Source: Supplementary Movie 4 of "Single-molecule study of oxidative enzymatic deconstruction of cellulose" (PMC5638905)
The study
The authors use real-time atomic force microscopy (AFM) in liquid to watch single cellulose-degrading enzymes on cellulose nanocrystals (about 127 nm long and 17 nm wide on average, made from filter paper) fixed on graphite. The enzymes are lytic polysaccharide monooxygenases (LPMOs) from the fungus Neurospora crassa and a cellulase, CBH I, from Trichoderma reesei.

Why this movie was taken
It belongs to the time-resolved analysis of the C1 oxidizing LPMO (NcLPMO9F) on several nanocrystals. There are no cells and no fluorescence: this is a single-panel greyscale AFM view, presumably brighter where the surface is higher. The rods are nanocrystals; orange numbers label six of them. Green and magenta circles and crosses are the authors' overlaid marks; their exact key is not given in the text available. Method: 16 µg/ml enzyme, pH 5 buffer with ascorbic acid, 25 °C. The printed clock runs from -2 to 25.2 min, about 40 s per frame; zero is probably enzyme addition. Scale bar 40 nm.

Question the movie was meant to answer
How do individual LPMO molecules interact with cellulose nanocrystals over time, and where on them?

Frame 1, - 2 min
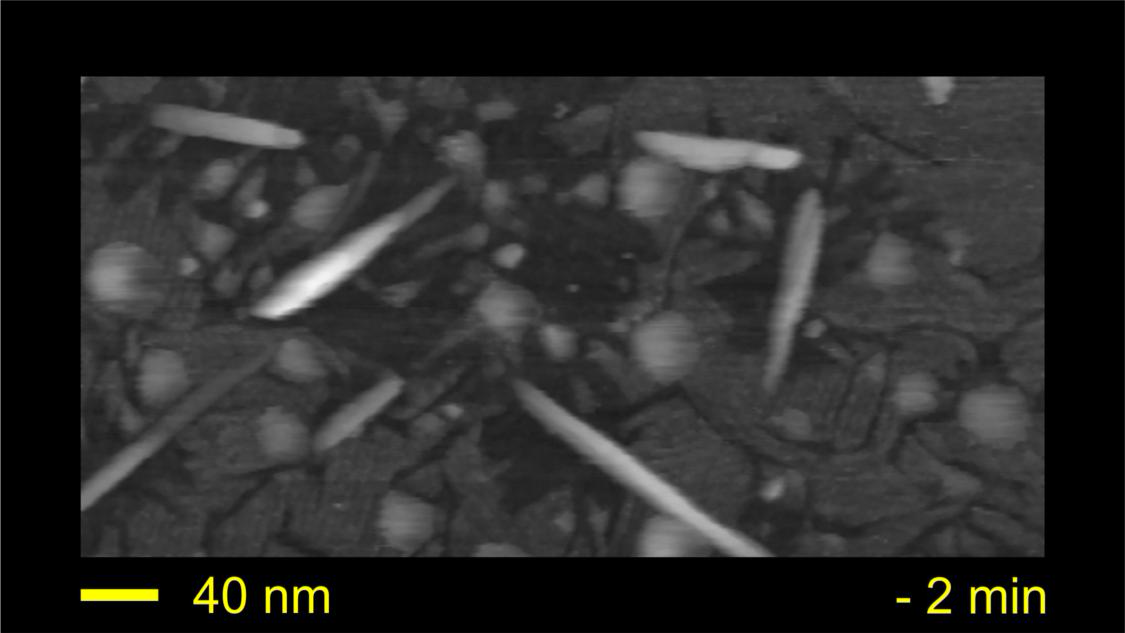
Cellulose nanocrystals lie on graphite here, probably still without enzyme, since the clock reads two minutes before zero. Each is a stiff bundle of parallel glucan chains held tightly by hydrogen bonding and stacking, which buries most glycosidic bonds and makes the crystal hard to digest. Seven are visible, from about 50 nm long to over 150 nm, some running out of the field. Most are smooth and tapered with no obvious breaks, although one already has a shallow notch along one side and a small rounded body lies close beside another. This is the baseline for judging later binding or damage.

NcLPMO9F is known to be a small copper enzyme whose flat face can sit on a crystal surface. Ascorbic acid reduces the copper, which then uses an oxygen co-substrate to oxidize C1 of a glucose unit and cut the chain without first pulling it out of the crystal. An LPMO should appear as a bump a few nanometres across, so the experiment can ask where molecules land, how long they stay and whether they move.

The rounded bodies roughly 30 nm wide are too large for single LPMOs, and the flat, angular patches are probably an adsorbed layer; neither can be identified from height alone. Small specks already on the graphite warn that not every later dot will be enzyme.

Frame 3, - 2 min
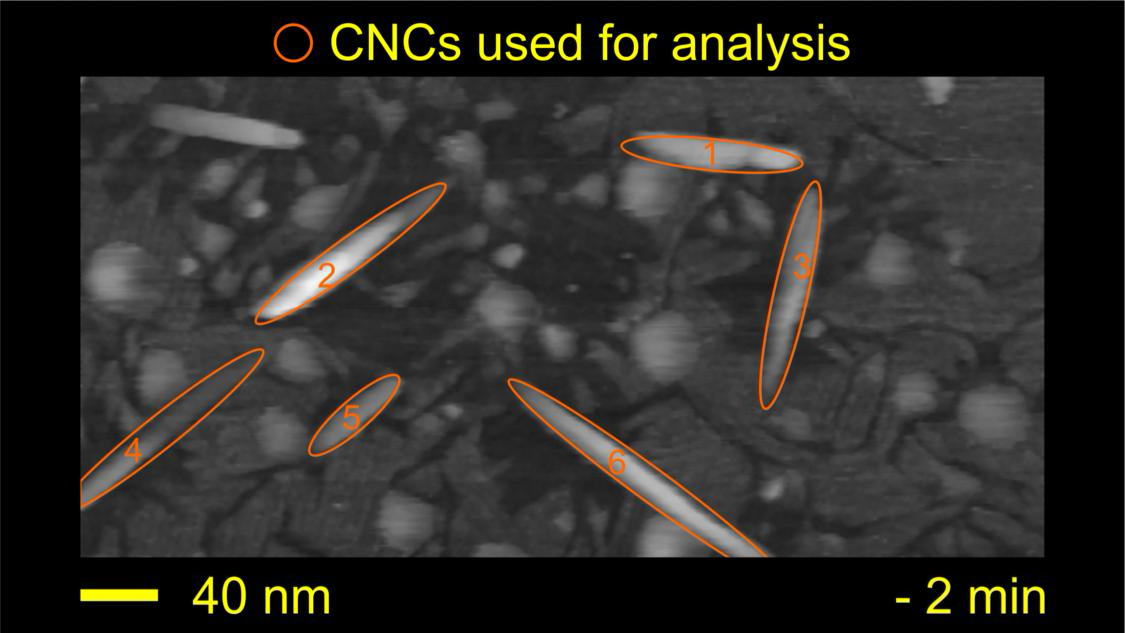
The cellulose has not changed: this is the same enzyme-free scan at -2 min, so the crystals' outlines and heights remain the baseline. The authors now identify the rounded bodies as air bubbles, which settles what the first note left open. Surface nanobubbles form readily on hydrophobic graphite in water, and because proteins often adsorb at air-water interfaces, these bubbles could hold some NcLPMO9F away from cellulose. Changes in them should not be read as enzyme action.

Six crystals are chosen for analysis, and the seventh, at the upper left, is left out for a reason not given. Crystal 1 is the one with a notch along one side. Such a defect could expose chains that are less tightly packed, making it a possible landing site, but it cannot later be counted as LPMO damage. Crystals 4 and 6 run out of the field, so events at their far ends will be missed while those ends stay hidden.

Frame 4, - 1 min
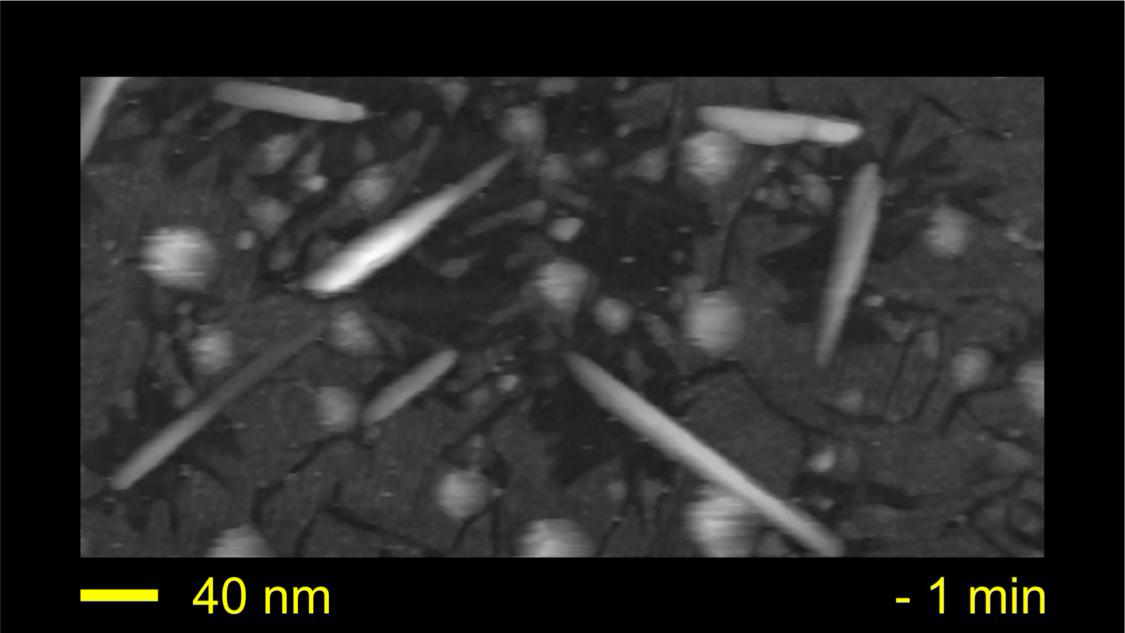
The cellulose is still intact one minute before the probable enzyme addition. Every crystal, bubble and crack has moved together relative to the scan window, so this is stage drift and the crystals have not slid over the graphite. Their stable arrangement means they are held firmly, and a later bump that changes place on a crystal can be judged against it. Drift during a scan can also slightly distort apparent crystal length, so small differences between frames should not be read as digestion.

The drift brings the lower ends of crystals 4 and 6 into view: crystal 4 now shows its free end, and crystal 6 is visible almost to its tip. Crystal ends matter because chains there are probably less constrained.

More short streaks dot the graphite than before. Presumably without LPMO present, they are scan noise or loosely held debris, a background against which real binding must stand out by persisting on cellulose.

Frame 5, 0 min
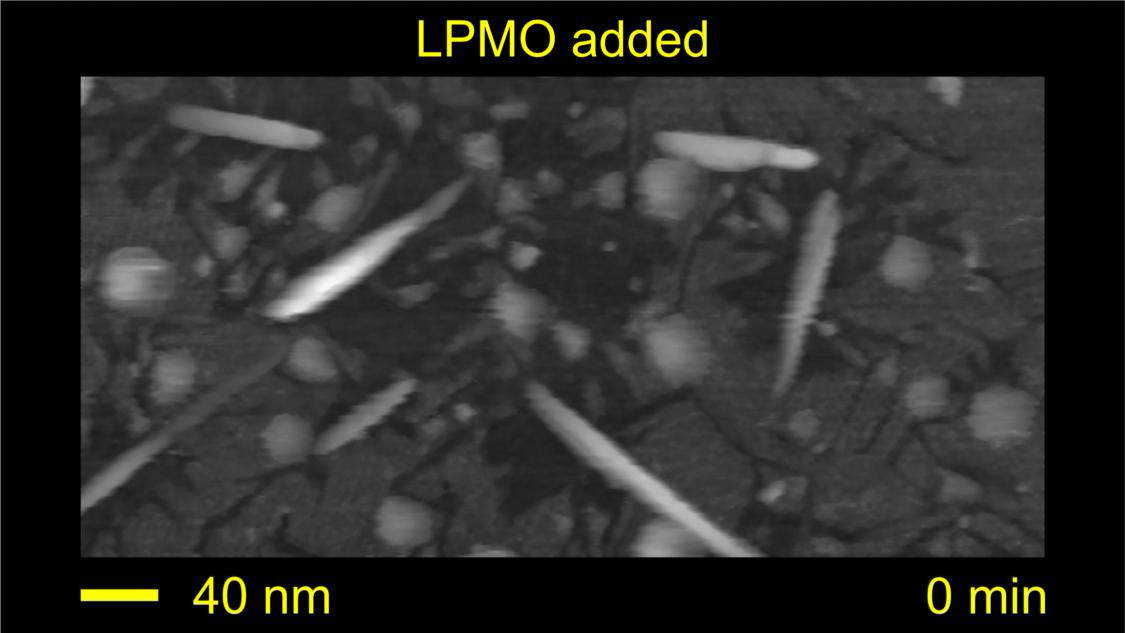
Enzyme addition is now confirmed by the caption, but no LPMO can yet be identified on the cellulose. At 16 µg/ml, a protein of roughly 25 kDa would be somewhat under 1 µM. It still has to mix through the liquid, find a crystal and have its copper reduced by ascorbic acid, so a quiet start is expected.

The crystals keep their outlines and their arrangement, while the whole scene drifts again. Several crystals have gained saw-toothed edges, and a streak crosses crystal sides near the small neighbouring particle. Because the teeth follow the scan lines on several crystals at once, they are probably disturbance from the injection, not chain cutting. Crystal 1's notch looks sharper, but it was there before the enzyme.

The graphite specks are fewer than at -1 min, which supports noise or loose debris. Drift has hidden the lower ends of crystals 4 and 6 again, so events there would be missed.

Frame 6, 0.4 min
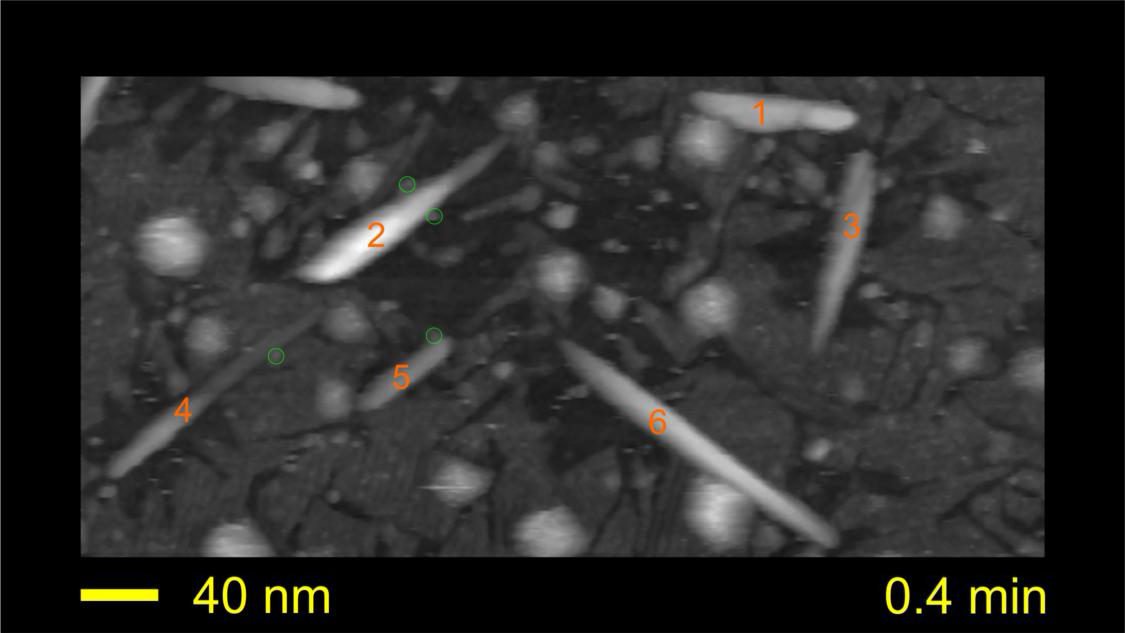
The first NcLPMO9F molecules have probably reached cellulose within about 24 seconds of addition. The authors place four circles here: two on opposite sides of crystal 2, one on the thin part of crystal 4 and one beside the upper end of crystal 5. Their key is not given, but newly bound enzyme is the likely meaning. All four sit at crystal margins, though a molecule only a few nanometres high would also be harder to pick out on the tall crown. Crystals 1, 3 and 6 carry no mark, including crystal 1's notch, so that defect is not an obvious early target.

Short streaks have also multiplied on bare graphite around crystal 6. They may be enzyme loosely adsorbed and moving under the tip, but similar ones appeared before addition.

The crystals show no cutting. Their saw-toothed edges are smooth again, which supports injection disturbance, and drift has brought the lower ends of crystals 4 and 6 back into view.

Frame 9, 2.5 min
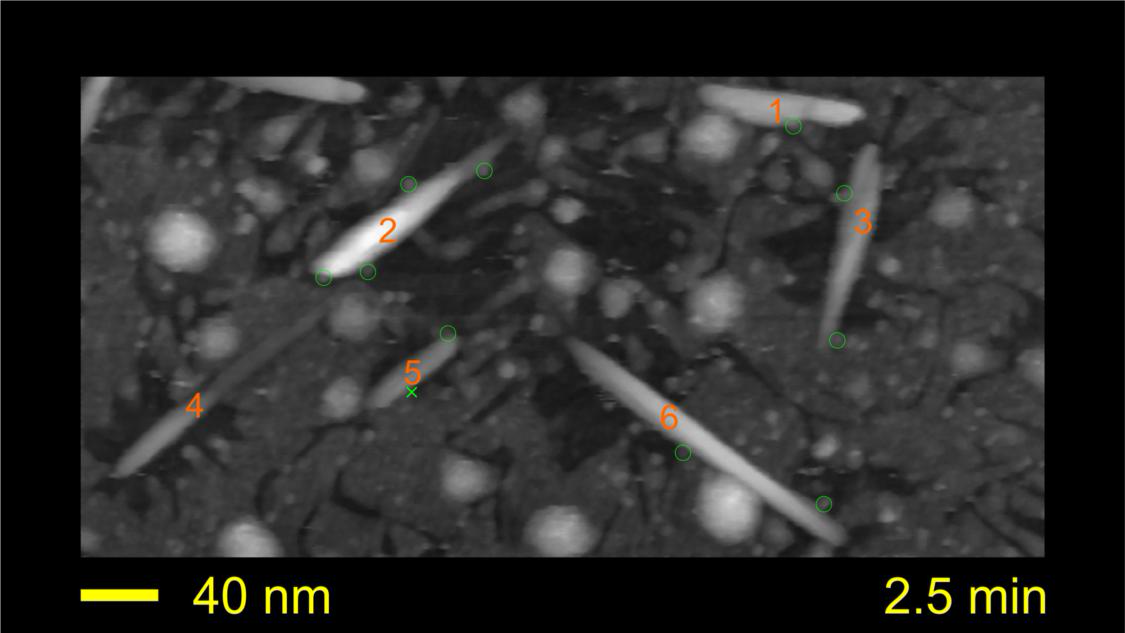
NcLPMO9F is now coming and going on cellulose, with more molecules bound: ten circles at 2.5 min against four at 0.4. Crosses repeatedly appear where a circle stood one scan earlier, so a circle probably means a bound molecule and a cross one that has just left.

Stay times differ. Both original molecules on crystal 2 were gone by 1.0 min, and crystal 4's left by 2.0 min, but the one at crystal 5's upper end has stayed through every scan, about two minutes. Weak contact between the enzyme's flat face and cellulose could explain the short visits; a longer stay need not mean catalysis. One site on crystal 2 was vacated and refilled, presumably by another molecule.

Crystal 3 has its first molecules, while crystal 4 has none. Two briefly occupied the notched end of crystal 1, weakening my remark that this region was not an early target. Marks still hug crystal margins, and no cutting is visible. More specks on graphite may be adsorbed enzyme.

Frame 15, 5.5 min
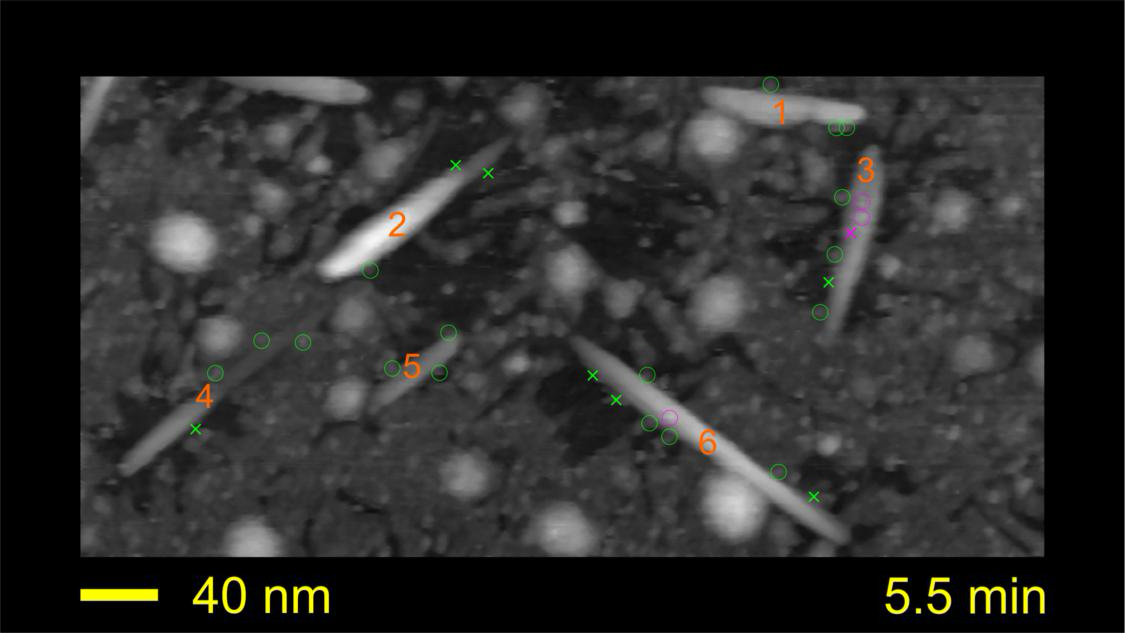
NcLPMO9F loads onto the cellulose in the first minute of this stretch and then holds level. Bound molecules rise from ten to 17 at 3.0 min and 23 at 3.5, then stay between 20 and 23 as about as many leave as arrive, ending at 20. Crystal 2 carries four or five until 4.5 min and then drops to one, so binding differs between crystals and remains reversible.

A second class of site now appears. Magenta marks lie along the crown of crystal 3 from 3.0 min and of crystal 6 from 3.5, while green ones stay at the margins; magenta probably means enzyme on the upper face. This corrects my impression that binding is confined to margins. On crystal 3 one upper-face position stays occupied from 3.0 to 5.5 min, while its neighbour below fills, empties, refills and empties again. Nearly fixed positions suggest repeated landing at favoured sites, though short slides between scans would be missed.

Crystal 5's long-staying molecule had gone by 4.5 min, and that end is now reoccupied. Enzyme gathered near crystal 4's thin upper arm, which looks fainter. The other crystals and the bare graphite gaps have dimmed by a similar amount against the layer around them, so that layer has probably thickened with adsorbed protein and begun to bury the arm; the arm's height above bare graphite is unchanged. No crystal is clearly cut.

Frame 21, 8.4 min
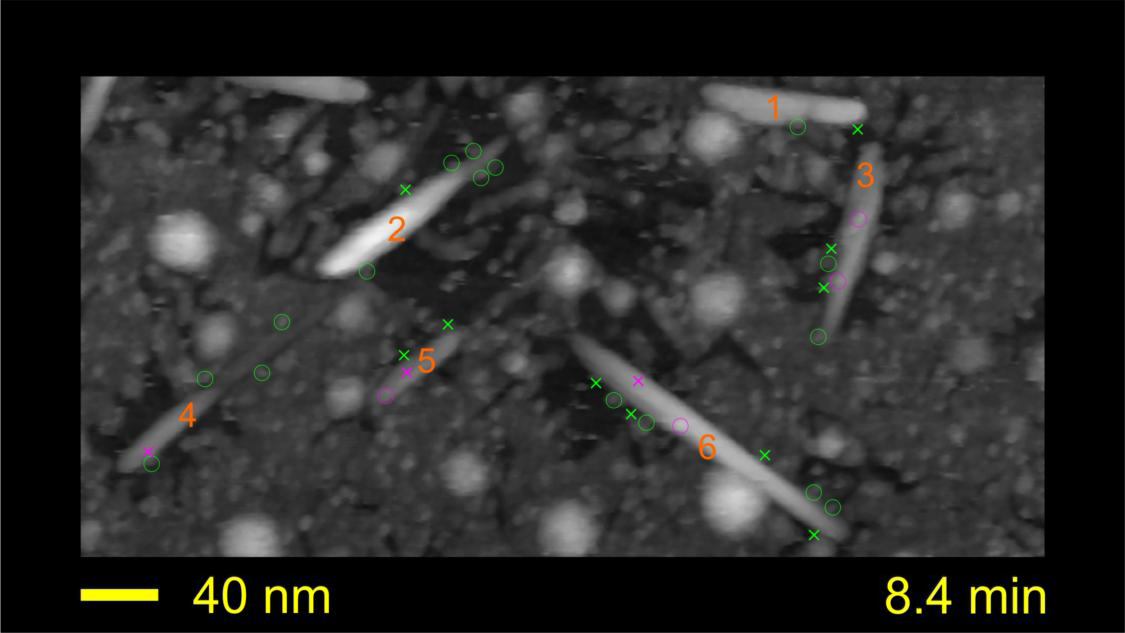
NcLPMO9F has probably come close to balance on the cellulose, with landings roughly matching departures. Twenty molecules are marked bound, the same total as at 5.5 min after a brief high of 26 at 6.4, but their places have turned over: crystal 2 rises from one to five, with four around its tapered upper end, while crystal 5 falls from three to one.

Favoured sites now have better support. Two places just vacated along one margin near crystal 6's upper end were refilled by 5.9 min. One stayed occupied until 7.9 and the other still is, so both held for at least two minutes while neighbours came and went. Crystal 5's upper end was again occupied for over two minutes before emptying at 8.4, although unseen exchange between scans is possible. Locally looser chains could explain such sites.

Upper-face binding has spread to crystals 4 and 5. On crystal 5 a molecule leaves and another appears about 13 nm away, through a new landing or a slide.

No crystal has visibly shortened or split. Scattered C1 cuts could leave a crystal's shape intact, so binding alone does not show how much oxidation has occurred.

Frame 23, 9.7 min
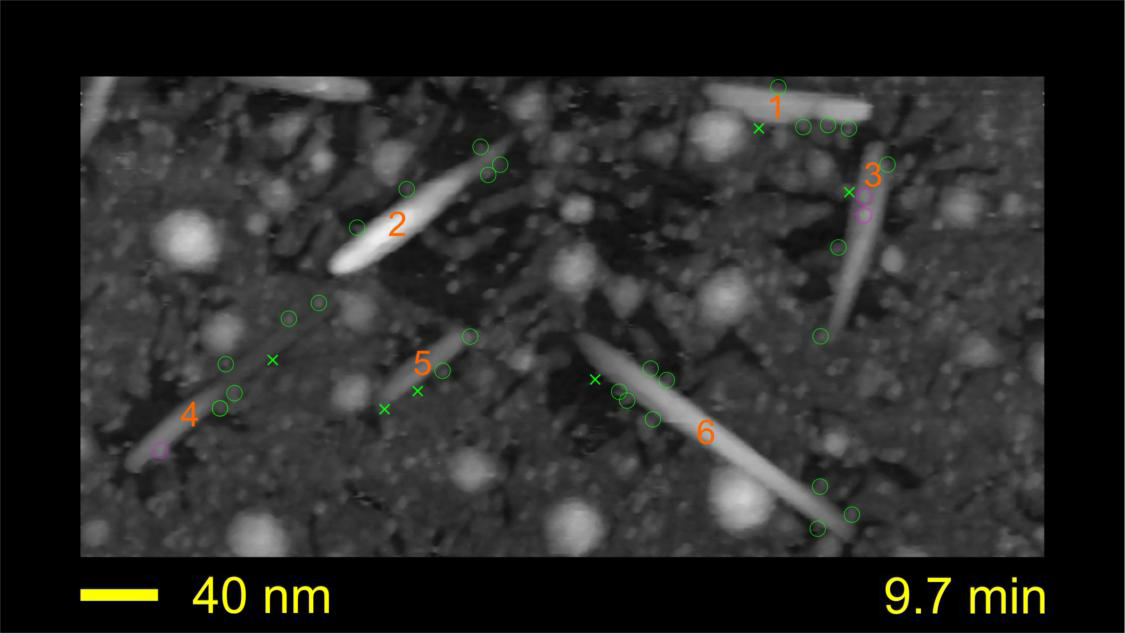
NcLPMO9F is still accumulating on the cellulose, so my last note was early in calling the system near balance: bound molecules rise from 20 at 8.4 min to 24 at 8.9 and 30 at 9.7. Arrivals stay about level, with 13 new circles and then 12, while departures fall from 9 to 6 despite the longer gap before the last scan. Slower release would explain this, but the counts are small and short visits go unseen. The gap between scans also lengthens here from about 30 to 47 seconds, so a gentler or clearer scan could itself raise the count.

The gain is almost all at crystal margins, while upper-face molecules go from four to two to three. Crystal 6 rises from five to eight, with five flanking its thicker upper part, although its crown empties. Crystal 1 rises from one to four. Three molecules at crystal 2's tapered end stay for all 1.3 min, among faster exchange elsewhere.

Side faces or loosened chains there may hold enzyme better, and earlier oxidation could create such sites. Yet no crystal visibly narrows or breaks, so that remains a guess.

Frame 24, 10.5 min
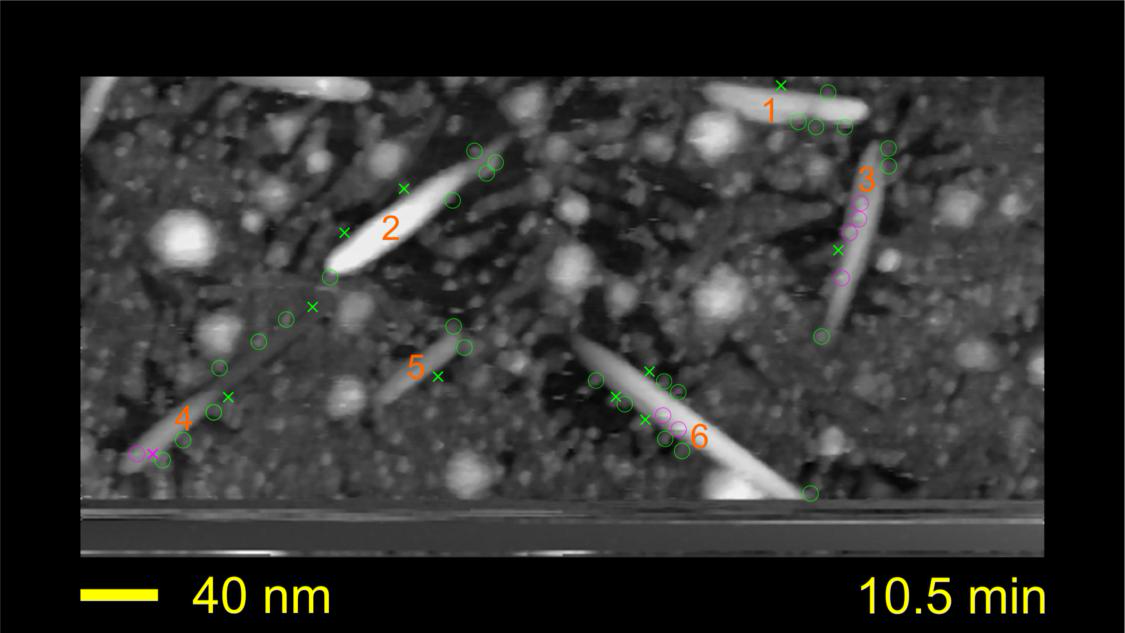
NcLPMO9F keeps accumulating on the cellulose, from 30 marked molecules to at least 34, but the gain is now on the upper faces. Margin molecules stay at 27 while upper-face ones rise from three to seven: crystal 3 goes from two to four, and crystal 6's crown, empty at 9.7 min, gains two about 10 nm apart. An interrupted scan hides crystal 6's lower tip, so two molecules seen there before cannot be scored.

Turnover has quickened: about 17 arrive and 11 leave, against 12 and 6, which weakens my slower-release idea. More frequent landing now seems the better explanation, perhaps because binding opens more sites, though the counts remain small. Crystal 6 loses three molecules and gains six, one near a place just vacated, while the trio at crystal 2's tapered end has stayed about two minutes. On crystal 4's upper face a molecule disappears and another appears roughly 9 nm nearer the lower end, through a slide or a fresh landing. No crystal is visibly cut.

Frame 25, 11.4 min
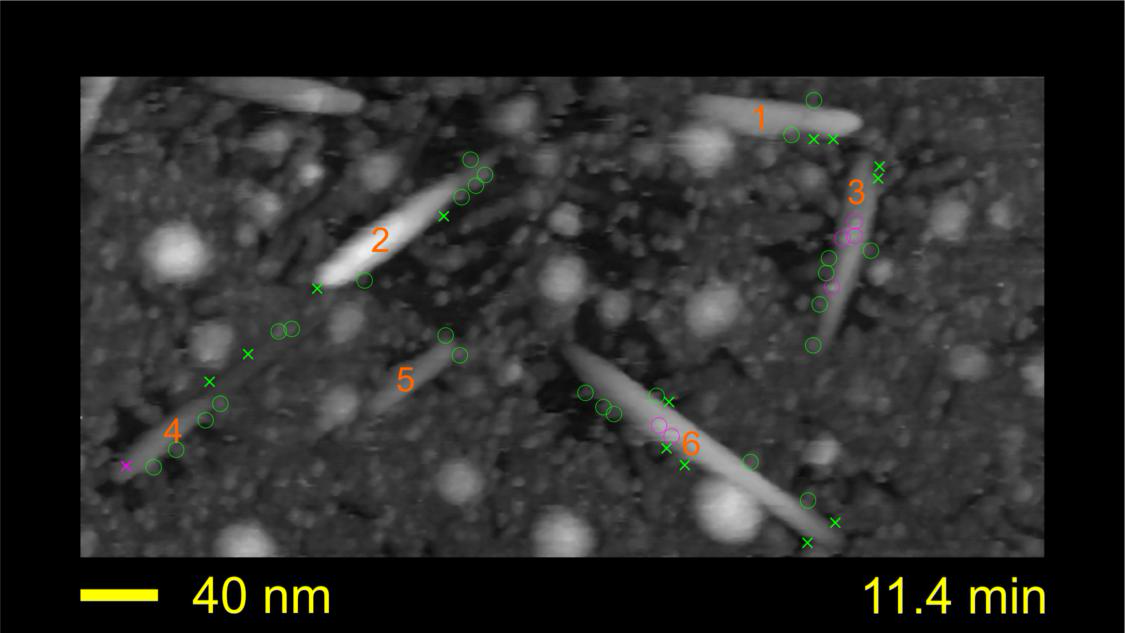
NcLPMO9F has stopped accumulating for now: marked molecules go from 34 to 32, as arrivals fall from about 17 to 10 while about 12 leave. That weakens my idea that binding steadily opens more landing sites. The complete scan also shows that the two molecules hidden at crystal 6's lower tip have gone.

Exchange is mostly at the margins, where about 11 of 27 molecules leave and all ten newcomers land. On the upper faces six of seven stay, including all four on crystal 3 and the pair on crystal 6. This hints at firmer contact with the flat face, though seven molecules are too few to be sure.

Recently vacated edge places on crystals 3, 4 and 6 are refilled, further support for favoured sites. The trio at crystal 2's tapered end, now there about three minutes, gains a neighbour. Crystal 1 drops from four to two.

The crystals all look dimmer together, which points to contrast rather than thinning, and none is visibly cut.

